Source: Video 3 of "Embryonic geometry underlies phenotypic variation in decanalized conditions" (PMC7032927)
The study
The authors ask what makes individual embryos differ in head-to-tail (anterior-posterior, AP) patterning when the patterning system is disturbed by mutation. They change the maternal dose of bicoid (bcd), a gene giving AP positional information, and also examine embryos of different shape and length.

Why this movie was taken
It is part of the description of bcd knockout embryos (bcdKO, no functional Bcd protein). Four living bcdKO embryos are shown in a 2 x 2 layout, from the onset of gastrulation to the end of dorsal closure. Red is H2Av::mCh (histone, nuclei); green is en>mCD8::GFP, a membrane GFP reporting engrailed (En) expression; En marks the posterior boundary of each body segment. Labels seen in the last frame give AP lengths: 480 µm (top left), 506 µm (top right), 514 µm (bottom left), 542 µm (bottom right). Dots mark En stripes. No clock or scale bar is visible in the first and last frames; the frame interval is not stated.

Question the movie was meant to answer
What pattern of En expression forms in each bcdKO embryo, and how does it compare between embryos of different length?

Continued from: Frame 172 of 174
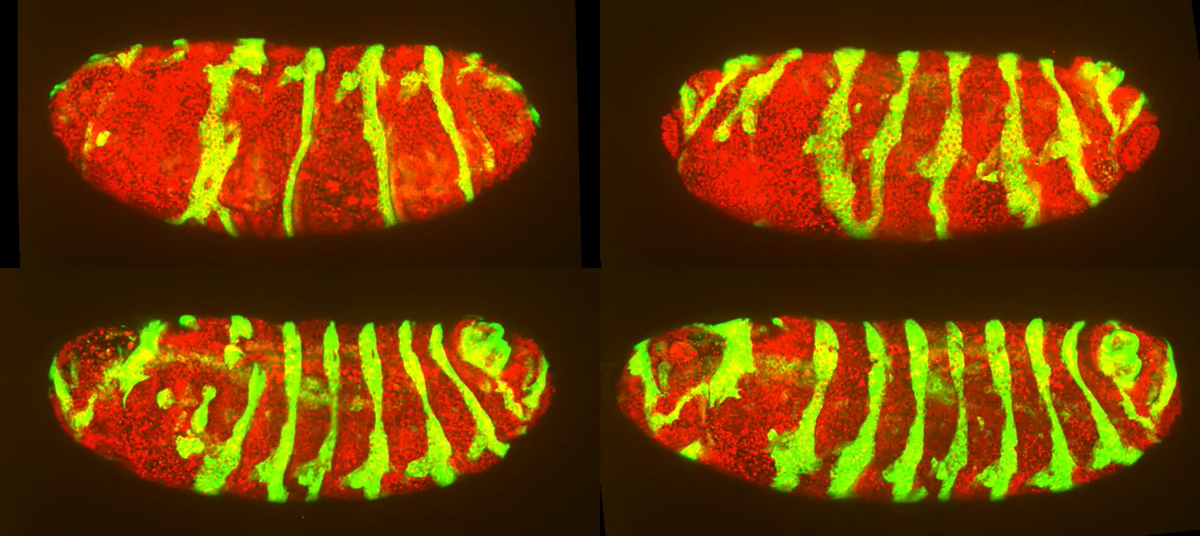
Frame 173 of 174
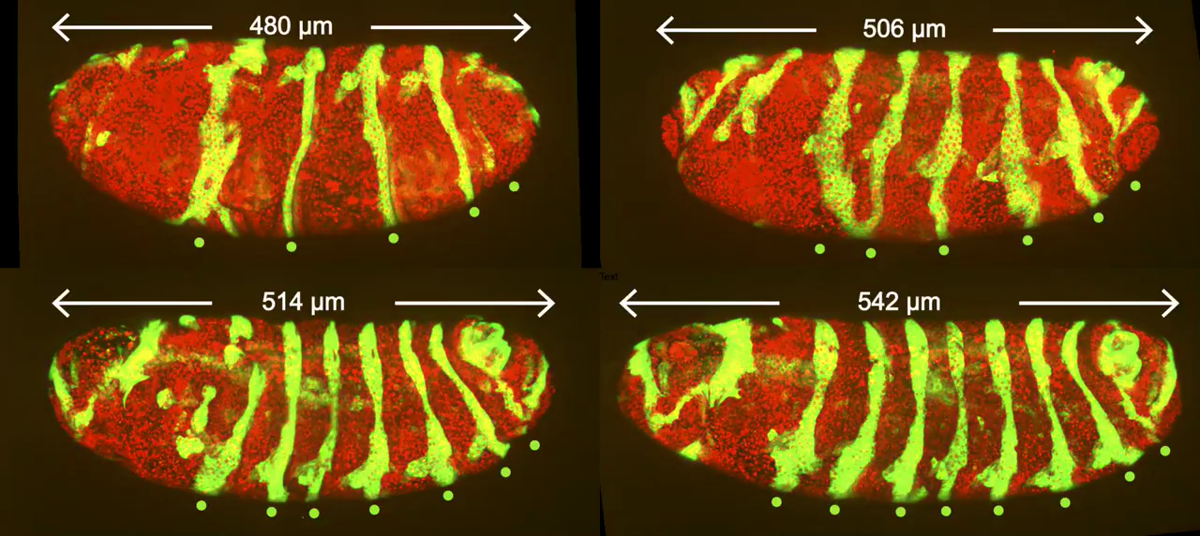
The tissue itself does not change: every En domain keeps its shape, so these epidermal compartments have reached a stable state. The added dots mark five En stripes at 480 µm, six at 506, seven at 514 and eight at 542. My counts were each one lower because I left out the hindmost stripe as tail structure; the ranking holds.

Simply fitting more segments of fixed width into longer embryos, as I implied, is not enough: the longest is only about 13% longer but has 60% more stripes, and its trunk stripes lie closer together. More likely, without Bcd, the gap and pair-rule network settles into different discrete patterns, with length biasing which one forms.

Both arms of the 506 µm loop are dotted separately, while the broad, forked first stripe at 480 µm gets one dot; it may combine two incompletely separated stripes, but that is a guess. Four embryos show an association, not that length causes it.

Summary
Without Bcd, the other maternal systems, presumably Nanos and Torso, must position the gap and pair-rule genes that set En stripes. Only the En output is visible, and times are frame numbers because no clock is shown. At frame 1, all four embryos are blastoderms without stripes. By frame 23 they have gastrulated, with pockets near both ends, and by frame 46 germ-band extension is finishing. En bands become detectable from about frame 38 at 480 µm, 44 at 514 and 542, and 50 at 506, near both ends first and in the middle later. Each embryo's delay after its own gastrulation is similar, so the staggering reflects starting stage. As germ bands retract (frames 91–113), the stripes straighten into trunk series of different number behind an En-poor anterior region. In the three embryos with visible amnioserosa, dorsal closure is under way by 136 and complete by 158. At 514 and 542 µm, opposing stripes mostly align across the seam. Later changes are movements: the 480 µm embryo rolls and the 542 µm one regains its blastoderm length. The fade at frame 169, confined to one embryo and one frame, was probably optical. Morphogenesis thus proceeds on different segment patterns without changing their number.

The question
Each embryo forms a posterior trunk series of En stripes behind an En-poor stretch, with further En domains at the head end. The dots at frame 173 mark five stripes at 480 µm, six at 506, seven at 514 and eight at 542. Shorter embryos have fewer, more widely spaced stripes. Frames 113–167 show the differences before the dots appear, and frames 46–68 show stripes emerging. The movie clearly answers what forms in these four embryos. It only partly answers the length relation: one embryo per length, seen in differing views, shows an association but neither cause nor how often each pattern arises.

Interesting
1. *Irregularities cluster at the front of the trunk.* The first stripe is split at frame 91 and later bridged and forked at 480 µm, looped to the second at 506 from about frame 104, and dorsally incomplete with isolated En patches at 514 (frame 167). The network may be least decisive there, perhaps between stripe numbers. After *bcd* knockdown in other work, the most anterior *eve* stripe varied most and split in 22 of 98 embryos (PMC4302997). The shapes are clear; the link is a guess. Test: image Eve or Ftz live, then follow En in the same embryos.

2. *The head end looks partly like a second tail.* There is an anterior pocket at frame 23. By frame 113 a bright En stripe with a fainter outer one, and an En-free cap, lie at both ends. This fits the mirror-image posterior structures known in *bcd* mutants, where fused abdominal segments lie between (PMC10759373); such fusion might explain the En-poor stretch. I am fairly confident of the symmetry, less of identities. Test: stain for Caudal, Abdominal-B and spiracle markers, and remove Torso.

3. *The caps change with body length.* They bulge from both tips of all four embryos by frame 113, flatten as the 480, 514 and 542 µm embryos push into the eggshell, and remain at 506. They may be terminal ectoderm or everted hindgut, duplicated at the head end. The loose cells outside the 480 µm tail are probably pole cells. Test: label Vasa and hindgut markers, and compare wild-type embryos under the same mounting.

